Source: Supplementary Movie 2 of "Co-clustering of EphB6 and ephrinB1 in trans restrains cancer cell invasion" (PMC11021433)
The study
The authors co-culture two sublines of the human breast cancer line MDA-MB-231, one expressing an Eph receptor and the other its membrane-bound ligand ephrinB1, and film what happens where the two kinds of cell touch. The main subject is EphB6, a receptor without kinase activity; EphB1, a kinase-active relative that also binds ephrinB1, is used for comparison.

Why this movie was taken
It is the wild-type, kinase-active EphB1 condition. Cyan is full-length WT-EphB1 tagged with mNeonGreen, in the receptor cells. Magenta is full-length ephrinB1-HaloTag labelled with 50 nM JFX650 dye, in the ligand cells. Overlap of the two looks white or pale. Expression is induced with doxycycline. Live lattice light-sheet microscopy, shown as maximum-intensity projections, one image panel beside text; title card first. The printed clock (read as h:min:s) reaches 00:29:55; frame interval not stated. The scale bar has no printed length; the matching figure uses 10 µm.

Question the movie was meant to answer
How are receptor and ligand signals distributed where the two cell types meet, and does their position change over about 30 min?

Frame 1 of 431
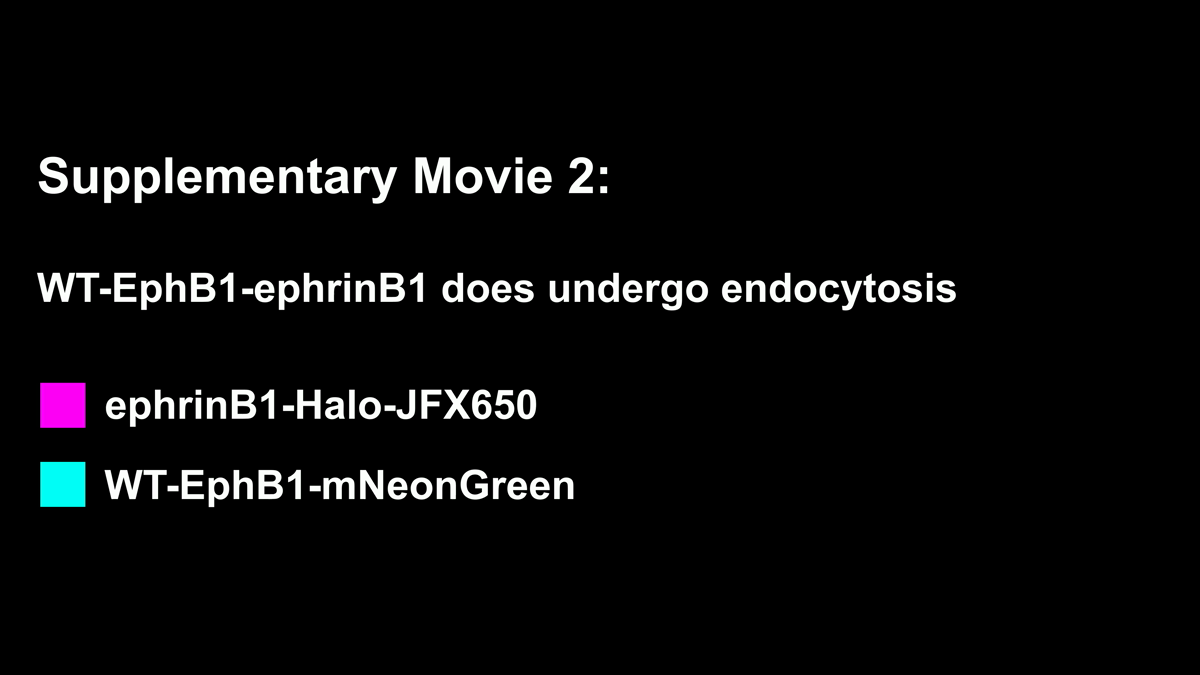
EphB1 and ephrinB1 form a signalling pair that works only where two cells touch, because both proteins are anchored in membranes. In this co-culture, one MDA-MB-231 subline carries EphB1-mNeonGreen and the other carries ephrinB1-HaloTag. Work on other Eph–ephrin pairs shows that binding across the contact gathers receptors into clusters, which lets their kinase domains phosphorylate one another and signal to the actin cytoskeleton, often making cells retract. Ligand can signal back into its own cell as well.

Such binding also poses a mechanical problem: the complex tethers the cells together. Cells can release it by cleaving the proteins or by trans-endocytosis, in which one cell swallows the complex along with full-length protein and some membrane from its neighbour. Kinase activity often promotes this uptake, so wild-type EphB1 is a useful comparison for kinase-dead EphB6.

The test is whether joint receptor–ligand signal stays at the contact or moves into a cell as puncta, and into which one. Overlap alone will not prove uptake, since a projection stacks surface and interior.

No cells are visible yet. The title card states that the complex is endocytosed, which is the authors' conclusion; the starting state of the contact remains unknown.

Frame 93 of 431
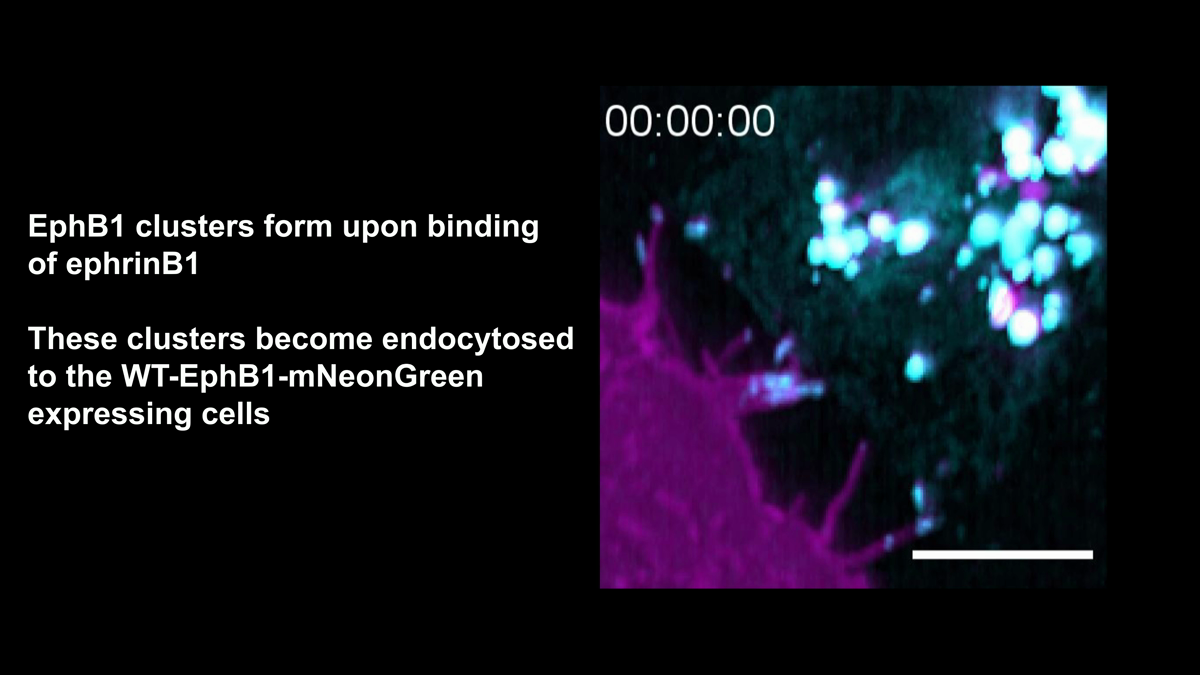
By the time recording starts, the receptor cell appears to have already taken up a large amount of ligand. Its dim, diffuse EphB1 outlines a cell holding many large, rounded bodies rich in both EphB1 and ephrinB1, well away from the contact. Because ephrinB1 is made only in the other subline, it probably arrived by earlier trans-endocytosis and collected in endosomes or lysosomes, though the projection cannot exclude some material lying on the surface. A few bodies show mainly ephrinB1, perhaps because EphB1 was sorted away or degraded, or because acidity dimmed mNeonGreen.

The ligand cell, evenly coated with ephrinB1, touches its neighbour mainly through thin protrusions, probably filopodia or retraction fibres. Small joint clusters sit at their ends, where binding would concentrate both proteins. No comparable bodies appear inside the ligand cell, so the existing distribution favours uptake into the receptor cell. This is a single starting state; cluster movement has yet to be shown.

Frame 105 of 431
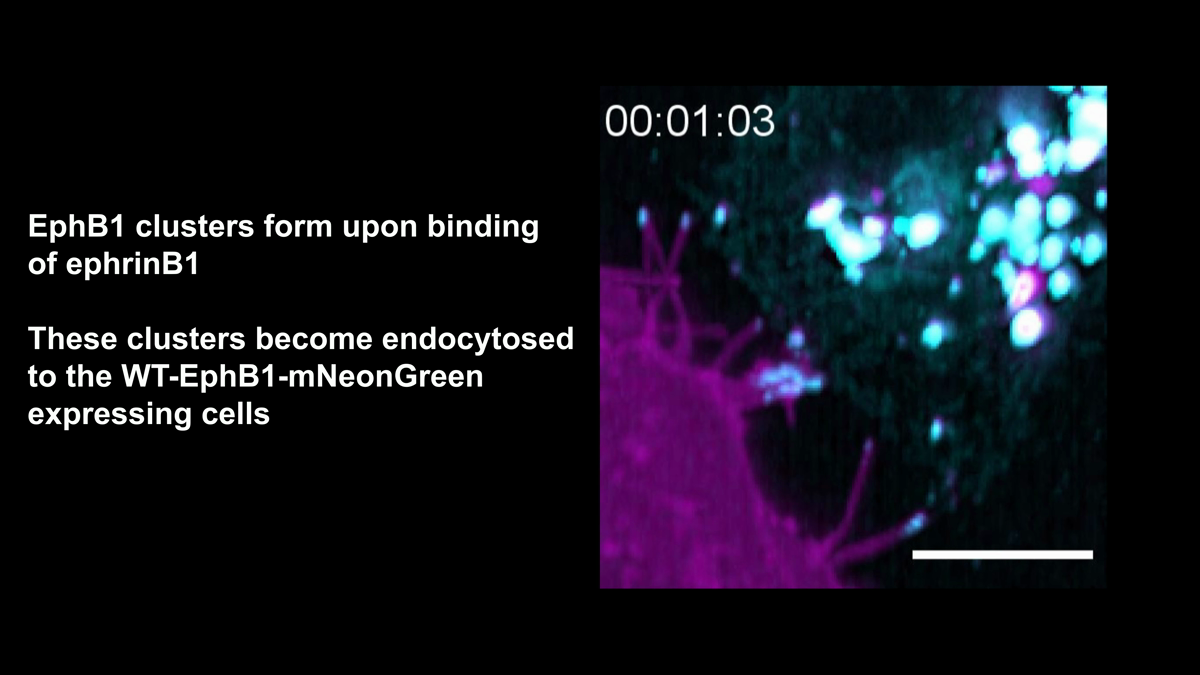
Joint EphB1–ephrinB1 material is now being carried into the receptor cell. One punctum, at first beside the lower contact, stays put for about 15 s, then moves inward over the receptor cell, ending roughly 3.5 µm away (if the bar is 10 µm) while the cluster on the protrusion tip stays behind. This is the first motion here that fits trans-endocytosis. Its pinching-off was not seen, so it could already have been internal, or could be a cluster swept along the surface by actin flow.

A larger body deeper in the receptor cell first drifts slightly toward the contact, then jumps inward by about 2 µm between 31 and 39 s. Such stop-and-go motion suggests an endosome pulled by microtubule motors.

Most contact clusters hold their place. At the upper contact, the ligand cell's protrusions splay and lengthen while keeping joint clusters at their tips, probably because bound complexes still tether them. Transfer therefore appears piecemeal.

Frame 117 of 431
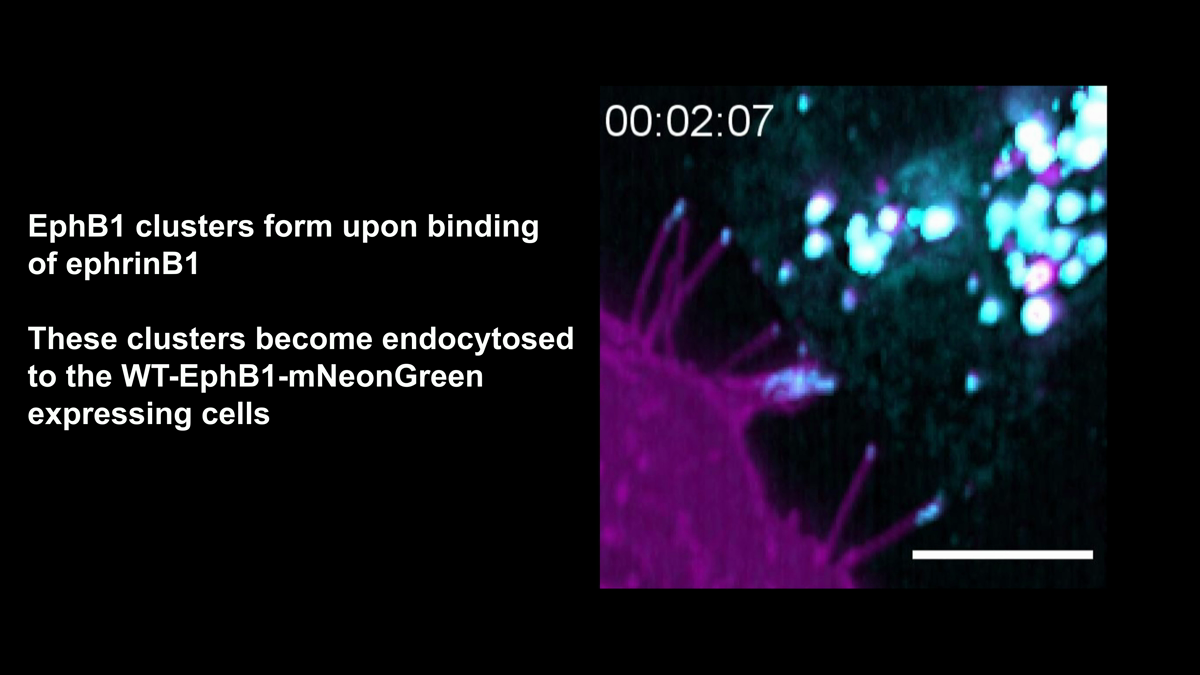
The receptor cell keeps drawing joint EphB1–ephrinB1 puncta inward, now from more than one place. The punctum that left the lower contact travels about 3 µm further over a minute, a slow creep compatible with either surface actin flow or transport of an early endosome. Another, beside the upper protrusion tips, moves about 5 µm and meets one coming from the central contact. By 2:07 one of the pair lies several µm inside the margin, though I can't tell which.

A larger body advances toward the main store, including about 2 µm in 8 s, which suggests microtubule motors. Two others peel off the middle clump and drift toward the contact before swinging partly back, so traffic runs both ways and the clump comprises separate compartments.

The ligand cell's upper margin pulls back by roughly 2 µm while its protrusions lengthen and keep their tip clusters. They are probably retraction fibres held by bound complexes. The central cluster persists, so uptake hasn't released the contact.

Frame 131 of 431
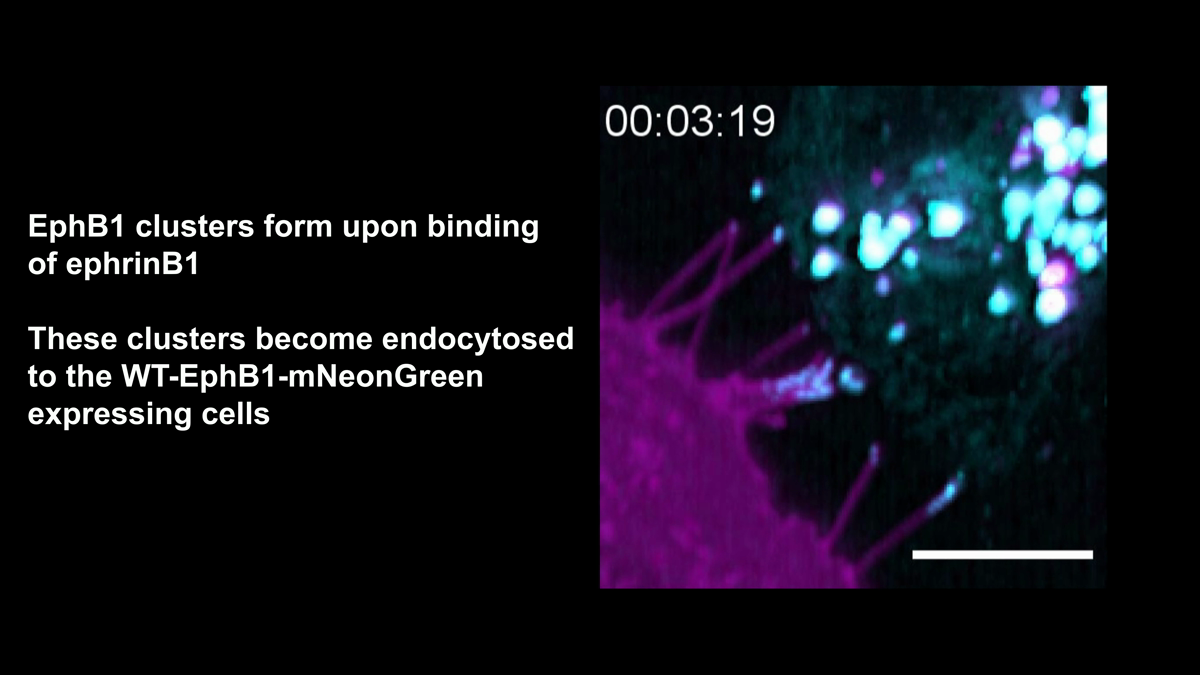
The receptor cell's upper margin now draws back by roughly 2–3 µm (10 µm bar assumed). The attached tips of the ligand cell's protrusions follow it and their shafts stretch, as expected if EphB1–ephrinB1 complexes bear load. One tether then gives way: between 2:39 and 2:55 the cluster on the uppermost tip separates, and by 3:19 it lies about 2 µm ahead of a bare tip, on the receptor side. By 3:19 a rounded joint body has also come off the central cluster's receptor-facing end. These are the first visible separations, and both favour the receptor cell. Probably it takes ligand membrane along, though scission inside an endocytic pocket isn't resolved and a faint link could remain.

The punctum from the lower contact continues inward, then, if tracked correctly, shuttles back and forth at up to about 0.4 µm/s. That pattern weakens the surface-flow explanation and fits an endosome on microtubules. The other clusters still hold.

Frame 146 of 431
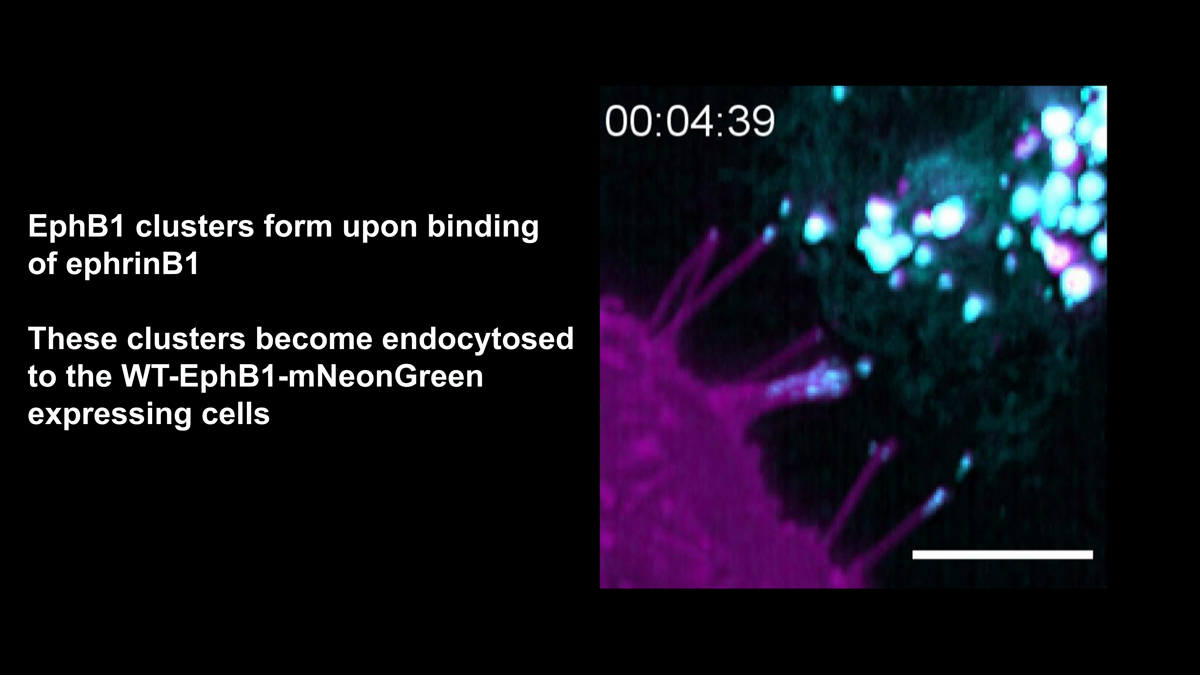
The receptor cell takes its share of two contacts in pieces. At the central cluster, the rounded body seen earlier divides at 3:35. Its outer part, a joint EphB1–ephrinB1 streak, lies about 1.7 µm ahead of the inner part and is gone by 3:43, while the inner punctum stays just off the cluster and creeps outward. Rapid removal into the receptor cell would explain the loss, but its destination can't be traced.

At the lower contact, the joint cluster on the lowest protrusion stretches, divides by 3:59 and is about 2.5 µm apart by 4:39. The distal half heads toward the receptor cell; the proximal half stays on the ligand cell's tip. No ephrinB1 thread is visible between them, which fits scission of ligand membrane, though a link too dim to detect could remain.

The punctum freed from the uppermost tip advances nearly 2 µm, while its bare protrusion shortens by about 1 µm, probably because tension was lost.

Deeper in, the tracked punctum moves nearly 4 µm further inward, over half of that in 16 s. A large body near the margin appears to join the middle clump between 4:23 and 4:39, consistent with motor-driven transport; fusion isn't resolved.

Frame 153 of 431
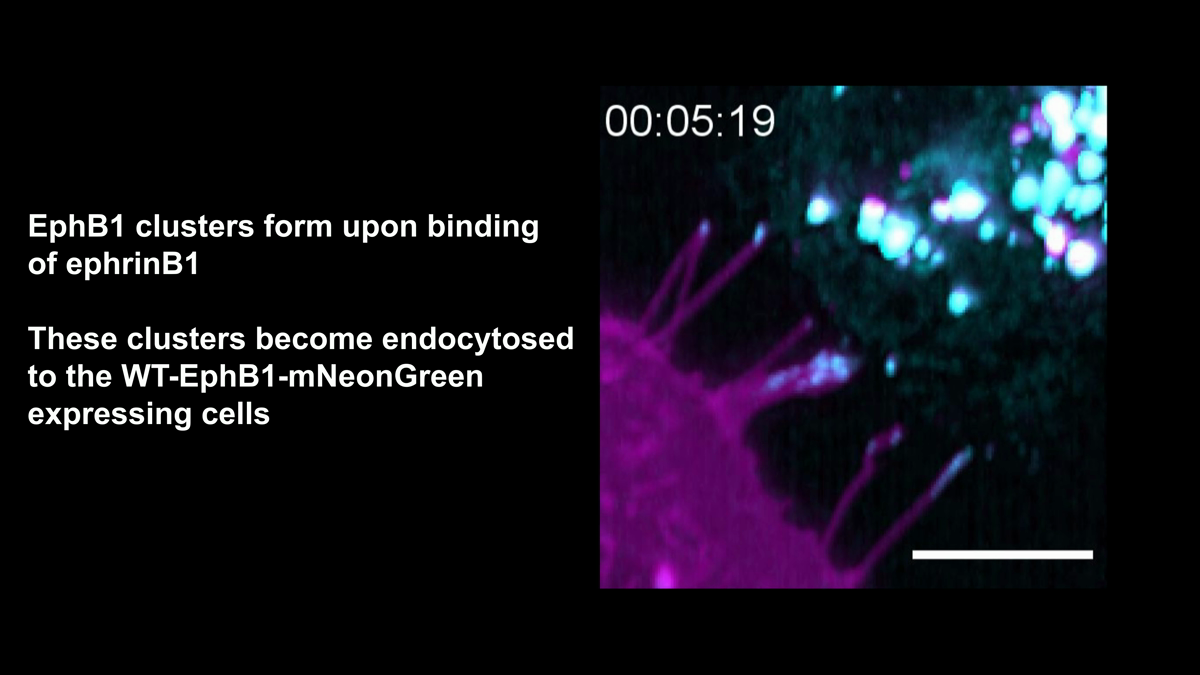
The receptor cell continues to strip joint EphB1–ephrinB1 material from the contact, now more decisively. At the central cluster, the small punctum lingers until 5:03, then moves about 1.5 µm clear by 5:19, leaving most of the cluster behind. This favours piecemeal removal, though entry into the receptor cell isn't resolved.

At the lower contact, a released punctum ends up roughly 4–5 µm into receptor-cell territory by 5:11, but a smaller one appears behind it and their identities could have switched. It is no longer distinguishable at 5:19, so its destination is unknown. The remaining tip cluster stretches toward the receptor cell as its protrusion lengthens, suggesting that bound complexes still bear load.

The punctum freed at the upper contact also can't be followed to 5:19; it may have returned to a tip. EphB1 is again visible at the once-bare tip, possibly through renewed binding.

Inside the receptor cell, one body parts from the middle clump by 4:55 and meets it again by 5:11, so contact there need not mean fusion.

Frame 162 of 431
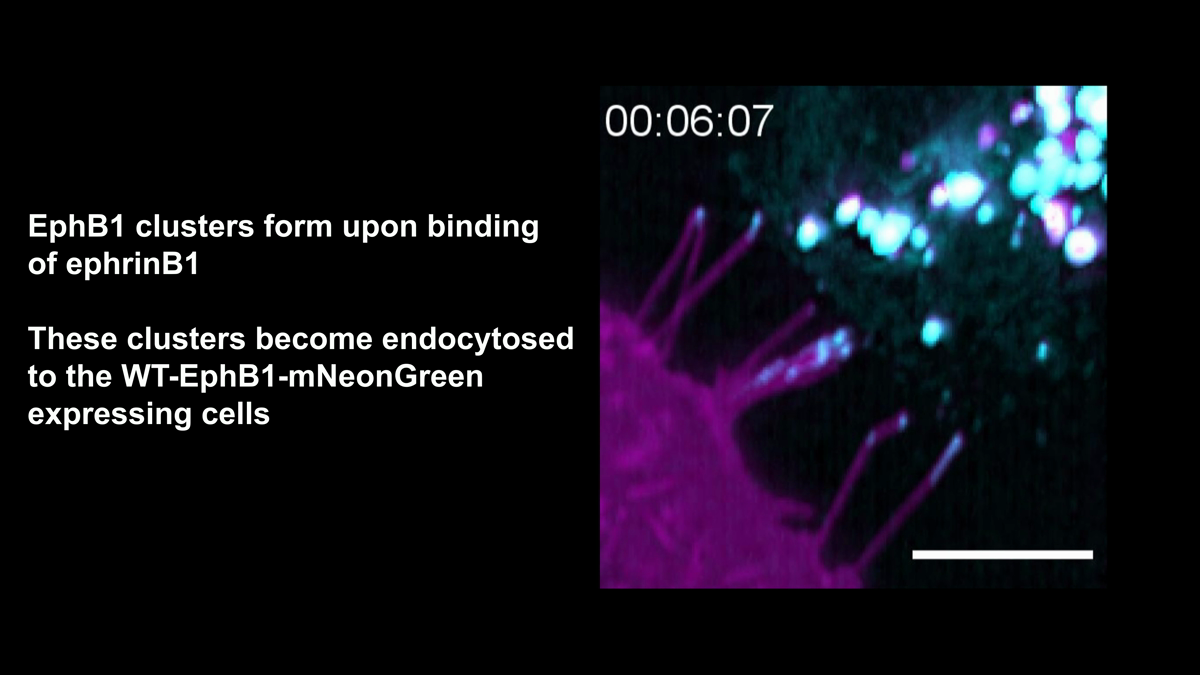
The receptor cell is moving EphB1–ephrinB1 material in both directions, so cargo near the contact isn't necessarily newly internalised. A large body below the middle clump travels outward, nearly 3 µm between 5:35 and 5:59, then edges back. Another near the margin drops about 2.7 µm toward the clump's leading edge in the final 8 s. Such bursts fit microtubule motors, probably with dynein and kinesins competing.

The punctum freed from the central cluster lingers until 5:27 and is gone from that spot at 5:35, when a small punctum appears beside the large body. If the same, it covered over 6 µm in 8 s, plausible for dynein, but identity is uncertain. A small EphB1-rich punctum seen from 5:51 moves outward about 3 µm.

Most contact clusters persist. The middle lower tip looks nearly detached at 5:35, yet is plainly joined to its shaft by an ephrinB1-rich segment at 6:07, so a dark gap alone doesn't prove scission.

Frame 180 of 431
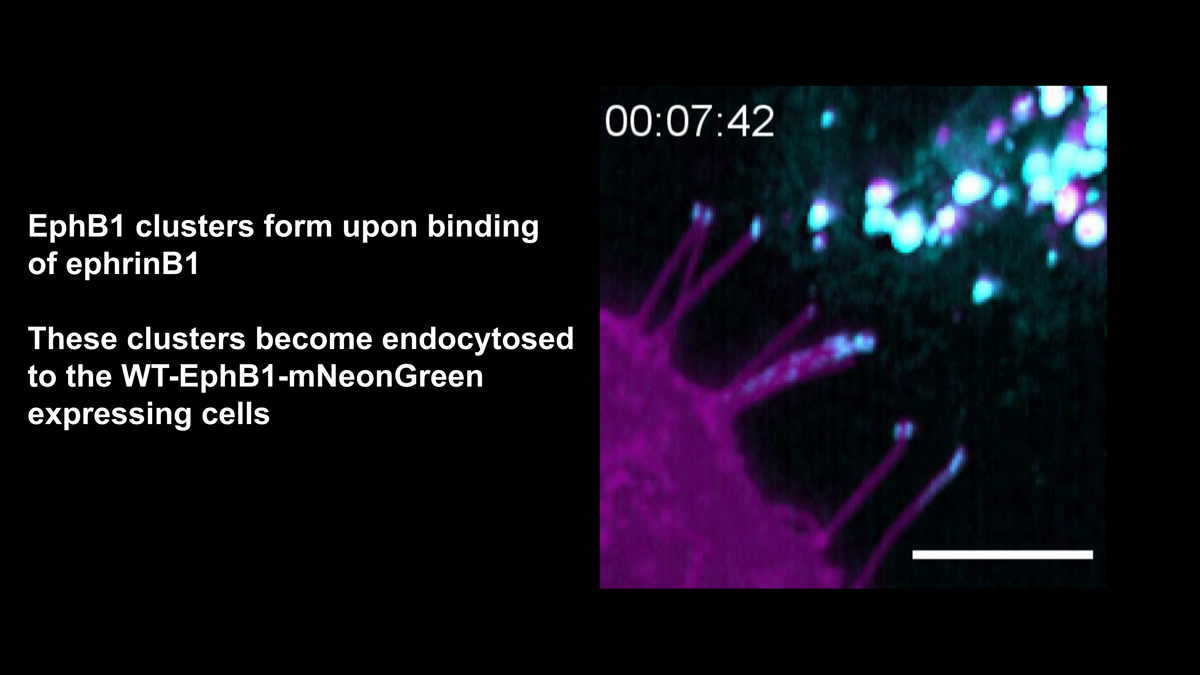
The receptor cell now shifts mainly to inward transport and takes one small piece from the central contact. The outer end of the joint EphB1–ephrinB1 cluster there stretches at 6:54, sits about 1.2 µm ahead of the tip as a separate punctum at 7:02 and is missing at 7:10, while most of the cluster stays on the ligand cell. Uptake is likely, though it could have merged back.

The body below the middle clump reverses its earlier outward run, moving roughly 2 µm inward by 6:23, slowing, then almost halting after 7:10. The small EphB1-rich punctum also turns back, covering about 4.5 µm between 6:23 and 6:54 before it stalls. Both reversals fit endosomes switching between kinesin- and dynein-driven runs. The body nearest the margin still swings toward the upper protrusion tips and returns by 7:10, without visibly picking up a tip cluster.

On the ligand cell, a side protrusion without visible EphB1 curls and shrinks toward the cell body, whereas the joint-tipped ones persist, probably because bound complexes anchor them. The lowest tip still slips back about 1 µm. On the middle lower protrusion, the proximal punctum closes on the distal one as the bent shaft straightens: redistribution along a continuous tether, not release. The central bundle narrows and keeps most of its clusters.

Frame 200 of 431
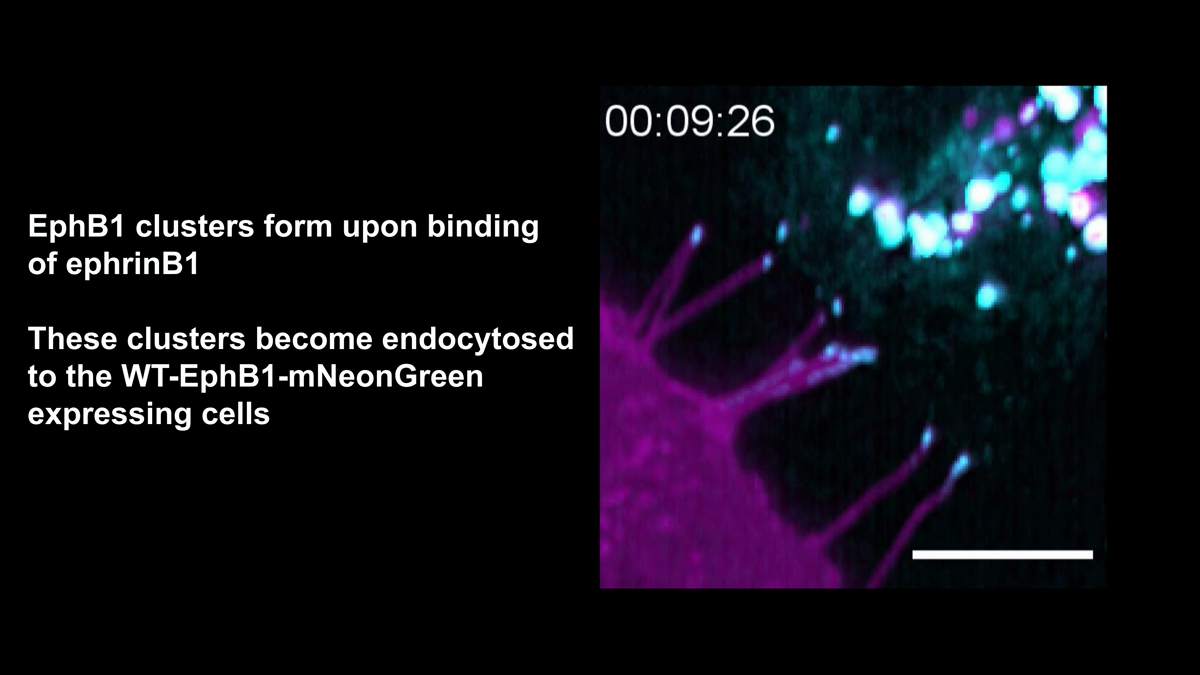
The receptor cell resumes taking material from the contact. A small joint EphB1–ephrinB1 punctum separates from the central cluster by 8:30, hovers beside it until 9:10, then moves a further 1.2 µm or so toward the receptor cell by 9:26. At the upper contact, one tip cluster stretches by 9:10 and divides by 9:26, its distal part about 2 µm ahead of the tip left on the ligand cell. Both again favour piecemeal transfer, though neither punctum has visibly entered the receptor cell and a faint tether could remain.

Inside, the large body near the margin creeps out about 2.4 µm toward those upper tips by 8:30, then appears to travel nearly 5 µm inward to the middle clump within 16 s. That abrupt reversal fits a switch to dynein. The tip cluster stays behind, so this body didn't carry it off.

The ligand cell's EphB1-free side protrusion briefly re-extends, then disappears by 9:26 while joint-tipped ones persist, further support for anchoring by bound complexes.

